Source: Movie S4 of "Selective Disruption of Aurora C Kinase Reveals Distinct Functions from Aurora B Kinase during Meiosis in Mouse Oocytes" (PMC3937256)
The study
The authors inject cRNA encoding mutant forms of Aurora C kinase (AURKC) into full-grown mouse oocytes, let them mature in culture, and ask what AURKC and its close relative AURKB each do during meiosis.

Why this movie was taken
It follows one living oocyte expressing AURKC-DN, a dominant-negative form in which two threonines of the activation loop (T171 and T175) are changed to alanine, for comparison with oocytes expressing a different AURKC mutant. Green is the GFP-tagged AURKC-DN protein; red is H2B-mCherry, which marks chromatin; grey is bright field. Single panel, 20× objective, 37°C. One image every 20 min; the printed clock (h:min) runs from 01:00 to 16:40. The caption says imaging began at breakdown of the nuclear envelope; exactly what the clock's zero refers to is not stated. Scale bar 50 µm.

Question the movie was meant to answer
How do the chromosomes and the cell as a whole behave during meiotic maturation when this mutant is expressed?

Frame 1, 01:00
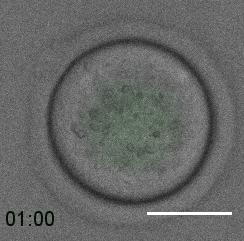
This cell is a fully grown mouse oocyte inside its zona pellucida, the glycoprotein coat seen as a faint outer ring. Normally, once the nuclear envelope breaks down, the paired homologous chromosomes condense, a spindle without centrosomes assembles around them, and wrong kinetochore–microtubule attachments are released and remade over several hours. The spindle then moves to the cortex, homologues separate, and one set leaves in a small polar body; the egg then arrests at metaphase II. AURKB and AURKC are the kinase subunits of the chromosomal passenger complex, which helps correct attachments, and AURKB is also known to support the spindle checkpoint and cytokinesis. AURKC-DN, lacking its activation-loop threonines, probably occupies partners such as INCENP without active signalling, so it could impair both kinases. The movie tests which steps still work.

At 01:00 the oocyte is early in meiosis I: it is round, has no polar body, and shows no clear nucleus, consistent with envelope breakdown. AURKC-DN-GFP is made but spread diffusely through the central cytoplasm, with no visible concentration on chromosomes. H2B-mCherry marks no chromatin yet; the chromosomes may be out of focus or the reporter too dim, so their arrangement cannot be judged.

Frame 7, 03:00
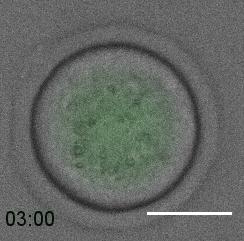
The oocyte is still translating the injected cRNA, so the dose of AURKC-DN is climbing: the GFP signal strengthens steadily over these two hours. Fully grown mouse oocytes are transcriptionally almost silent but translate injected message well, and slow GFP maturation may add to the rise. If the mutant competes for INCENP, its grip on Aurora signalling is probably tightening just as the spindle should be forming.

The protein stays diffuse, with no chromosome-like concentration, though excess unbound protein could hide a small bound pool. The signal also reaches farther toward the cortex, which is probably the brighter signal becoming detectable where the cell is thinner; its earlier central look need not mean the protein was confined there.

Cytoplasmic granules keep changing position, so the cytoplasm remains mobile. The oocyte stays round without a polar body, as expected this early in meiosis I, and H2B-mCherry still reveals no chromatin, so spindle assembly and chromosome alignment cannot be judged.

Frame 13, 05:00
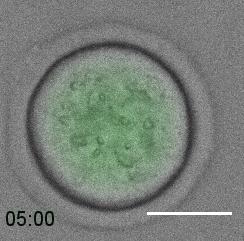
The oocyte remains in meiosis I while AURKC-DN-GFP keeps accumulating, so the injected message is probably still being translated or its product is still maturing. The signal strengthens again and reaches farther toward the cortex, although the medium outside the cell also brightens, so part of the rise is imaging. AURKC-DN still forms no chromosome-like focus: either most of it is unbound, or a small bound pool is lost in the out-of-focus cytoplasmic glow.

Ring-like bodies several micrometres across, probably vesicles or granule clusters, become sharper. Some can be followed over the last 40 minutes with only modest displacement, so cytoplasmic movement here is slow; a focus change could account for the sharpening.

In normal mouse oocytes, a bipolar spindle is usually present by now and the first polar body comes out several hours later, so the round, undivided shape does not yet show a delay. H2B-mCherry still reveals no chromatin, leaving alignment unknown.

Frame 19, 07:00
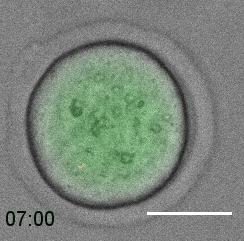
The chromosomes may have come into view for the first time: H2B-mCherry shows a faint patch about 5 µm across, well off-centre, between the middle of the oocyte and its cortex. This is probably part of the condensed meiosis I chromatin, visible now because the reporter has accumulated or the chromosomes have entered the focal plane. It appears only at 07:00 and is too weak to show alignment. An off-centre position would fit a spindle moving toward the cortex, but also chromosomes that started off-centre.

AURKC-DN-GFP keeps rising and remains diffuse. It is not clearly enriched at the patch, so chromosome binding is still unproven.

The oocyte has narrowed by a few micrometres, widening the perivitelline space on the side away from the patch. This slight shape change may reflect cortical tension or a small rotation; no furrow or polar body is present. The ring-like bodies shift only modestly, so there is no sign of vigorous streaming. The oocyte is still undivided, which at this hour is not yet abnormal.

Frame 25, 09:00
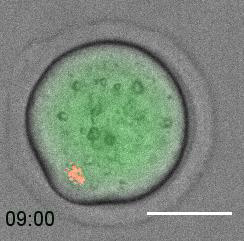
The oocyte seems to be preparing to divide: its chromosomes lie near the cortex, and the surface beside them is changing shape. H2B-mCherry now marks a clump about 10–14 µm long, confirming that the faint 07:00 patch was chromatin. The clump shifts about 6 µm outward, mostly early on, in keeping with spindle migration, which in normal oocytes is driven by actin. If so, this step survives the mutant, though the spindle itself is unlabelled.

From about 08:00 the cortex flattens on both sides of the chromosomes, leaving a blunt bulge over them by 09:00. Chromatin-derived Ran-GTP, known to remodel cortical actin and myosin, probably drives this local response. There is no furrow or polar body yet.

The chromatin appears in turn as a clump, a curved band, scattered pieces and a clump again. Loosely aligned bivalents or a rotating plate could explain this, but so could focus and weak signal; homologue separation is not shown. AURKC-DN-GFP remains diffuse, without clear chromosome enrichment.

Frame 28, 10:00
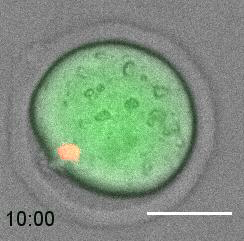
The oocyte begins pushing out its first polar body, while its visible chromosomes are still inside the egg. Just before this the cortex over the chromosomes changes abruptly: between 09:00 and 09:20 the blunt bulge becomes a flat face, and the cell shortens by about 8 µm along that axis while widening slightly. The chromatin is displaced with the surface and stays about 13 µm beneath it, so this is not spindle migration. Cortical contraction would explain the flattening; but the ring-like bodies rearrange at the same step, so the cell may instead have rolled and turned its bulge out of focus.

By 09:40 a protrusion about 10 µm across pushes out from the flat face, while H2B-mCherry remains in one compact mass just inside. At 10:00 the protrusion is irregular and less distinct, perhaps collapsing or turning out of focus. In normal oocytes protrusion follows a fall in CDK1 activity, which lets actin drive the spindle into the cortex (PMC6168559). This could be that step or a simple bleb; anaphase is not shown, because no second chromatin mass is visible.

The chromatin ends 12–14 µm across, its edge about 5 µm from the surface; brightening probably exaggerates its growth.

AURKC-DN-GFP remains diffuse; its jump at 10:00 reaches even the dark cell outline, so it is probably largely imaging.

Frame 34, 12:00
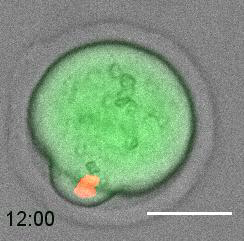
The oocyte pushes out a polar body-like bud and partly marks it off, but its chromosomes come to span the border instead of parting cleanly. A small bud encloses the visible chromatin by 10:20 and widens by 10:40 to about 37 µm, over a third of the oocyte's diameter; it then stays about that size. So the 10:00 protrusion was probably the start of this outgrowth rather than a bleb that failed.

The egg's dark margin runs across the base of the bud from one shoulder to the other, clearest at 10:20–11:00 and still visible at 12:00. A furrow may therefore have cut deep between bud and egg, or the egg's rounded edge may simply overlap a broad neck in projection. The shoulders are only about 3–4 µm deep, and sealing is not shown. AURKB/C activity supports cytokinesis elsewhere, so the mutant could be weakening closure.

H2B-mCherry forms a plate-like bar wholly on the bud side at 10:40. From 11:00 the chromatin straddles the margin; it is notched from about 11:20 and two-lobed at 12:00, with one lobe in the bud and the other at the egg's side. GFP overlies the inner lobe more strongly, which fits its lying in or beneath the thicker egg cytoplasm. This could be an anaphase that barely separates the homologue sets, or unseparated chromosomes caught in the furrow. No mass lies free in the egg, though one could be out of focus. AURKC-DN-GFP remains diffuse.

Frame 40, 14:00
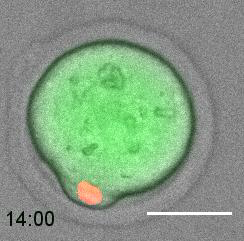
The oocyte is failing its first division: the border between bud and egg disappears while the chromosomes gather into one mass. At 12:20 the H2B-mCherry clump opens into a thick mass in the bud and a thinner bar on the egg side, a few micrometres apart and still joined along one side. This strengthens the idea of a partial anaphase, although lagging, unequally split or furrow-trapped chromosomes would look similar. The gap narrows by 12:40, and from 13:20 only one compact mass remains, close to the bud's tip.

The dark margin across the bud's base is still visible at 12:20, breaks up over the next 40 minutes and is gone by 13:20, so bud and egg now look continuous. The shoulders become shallower, from about 3 to 2 µm, but the tip hardly retreats: by 14:00 the bud has opened into a broad bulge without yet sinking back. Loss of the furrow therefore comes before loss of the protrusion.

The same activation-loop mutant caused failed cytokinesis and polyploid oocytes in earlier work (reviewed in PMC4534787). In other cells AURKB helps organise the central spindle and stabilise the furrow, so the mutant probably weakens both, and two sets could then collapse into a shared spindle. Rotation could instead overlap two sets in projection, but would not easily explain the fading border. AURKC-DN-GFP stays diffuse.

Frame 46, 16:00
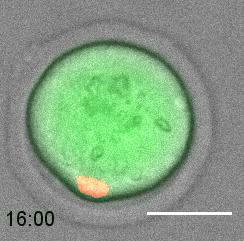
The oocyte has now failed to cut off a polar body and is a single cell again, with all the visible chromatin inside it. The bulge subsides gradually rather than snapping back: its remaining notches fade mostly by about 15:20, and by 16:00 only a blunt corner remains over the chromosomes. Cortical tension probably rounds the cell once the furrow lost support, so the neck never sealed. This also argues against a finished polar body seen end-on.

The chromosomes stay condensed and within a few micrometres of the cortex. Their H2B-mCherry mass is ragged at 15:00, then compacts and by 16:00 lies as a bar about 20 µm long along the surface. This could be a new metaphase-like plate or an unaligned cluster turned sideways. If homologues did separate earlier, both sets probably remain here, leaving an egg with twice the normal metaphase II content.

AURKC-DN-GFP stays diffuse; the stronger overlap with chromatin probably reflects thicker cytoplasm around it, not binding.

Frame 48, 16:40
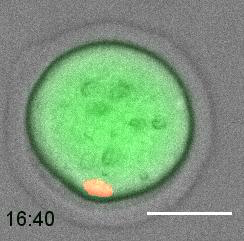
The oocyte ends the movie undivided, its chromosomes still condensed beneath the cortex. The H2B-mCherry bar shortens only slightly, to about 18 µm, and shifts about 3 µm along the surface. The blunt corner over it softens a little. Nearby ring-like bodies move in different directions, so whole-cell rotation alone does not explain the shift.

No nucleus re-forms and no second division attempt begins, so CDK1 activity is probably high at this point. In normal oocytes, protrusion requires CDK1 activity to fall (PMC6168559), so the earlier bud suggests that it dipped and then recovered. That favours a metaphase II-like arrest, normally held by Mos–MAPK and Emi2, although without a spindle or cyclin marker a meiosis I-like state cannot be excluded.

Overall, this oocyte brought its chromosomes to the cortex, raised a polar body-like bud and partly marked it off, but the border vanished before the bud was reabsorbed. The failure is clearest in completing cytokinesis. The chromosomes lay across the border and briefly formed two lobes, so some segregation may have occurred, but it was not kept. Weakened AURKB/C signalling is a likely cause, though one cell cannot prove it. AURKC-DN-GFP never clearly concentrated on chromosomes.

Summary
A mouse oocyte normally matures by building a spindle around its condensed chromosomes, moving it to the cortex, separating homologues and discarding one set in a small polar body. Aurora B/C kinases, in the chromosomal passenger complex, help correct attachments and support cytokinesis. AURKC-DN probably competes with them for partners.

From 01:00 to 09:00 this oocyte stays undivided while diffuse AURKC-DN-GFP accumulates. H2B-mCherry first shows chromatin faintly at 07:00, already off-centre; it then lies nearer the cortex, which bulges over it by 09:00 and flattens abruptly at 09:20. A protrusion forms at 09:40 and becomes a broad bud by 10:40, with the visible chromatin inside and the egg's margin running across its base. From 11:00 the chromatin straddles that border; it is two-lobed at 12:00 and partly split at 12:20, then forms one mass by 13:20 as the border disappears. The open bulge persists past 14:00 and subsides mainly between 14:20 and 15:40. By 16:40 the cell is nearly round and undivided, with condensed chromatin beneath its cortex.

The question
The movie answers clearly for the cell as a whole and only partly for the chromosomes. With AURKC-DN expressed, this oocyte starts polar body formation but cannot complete cytokinesis: a protrusion at 09:40, a bud with a visible border from 10:20 to about 12:20, loss of the border by 13:20, loss of the bulge by 15:40, and a single cell at 16:00–16:40. The study's AURKC-LA oocyte (Movie S3) instead separates two chromatin masses, one in a polar body that is kept.

Chromatin reaches the cortex, enters the bud, then lies across its border and stays condensed. The two lobes hint at segregation, but no lasting second mass appears. Early alignment is unseen, because H2B-mCherry shows nothing before 07:00. One oocyte, without an uninjected control or spindle marker, cannot show how often this happens or that the mutant causes it. Earlier work with the same activation-loop mutations did report failed cytokinesis, premature segregation and polyploid oocytes (reviewed in PMC4534787).

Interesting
1. The chromatin spans the border between bud and egg, partly splits at 12:20 and rejoins by 13:20 as the border fades. Separated homologues may have collapsed together, or unseparated chromosomes may have been trapped in the furrow, as happens when CDK1 is inhibited before securin is destroyed (PMC6168559). Confidence is low, since rotation or focus could mimic the split. Confocal imaging of kinetochores and tubulin, then chromosome counts, would decide.

2. The border is lost about an hour before the bulge clearly subsides. The furrow may fail first for lack of AURKB/C at the central spindle, or the spindle may collapse; in other oocytes a protrusion recedes when its spindle collapses during extrusion (PMC6168559). The order of events is fairly certain, the mechanism is not. Live actin, myosin, membrane and spindle markers, with rescue by active AURKB or AURKC, would test both.

3. After regression the chromatin stays condensed beneath the cortex, and no second attempt follows by 16:40. The egg may have reached a metaphase II-like arrest without dividing, or returned to a meiosis I-like state; the earlier protrusion favours the first, because it normally needs CDK1 to fall. Persistent condensation is fairly certain; the cell-cycle state is not. Cyclin B and securin reporters, and activation with strontium, could distinguish them.

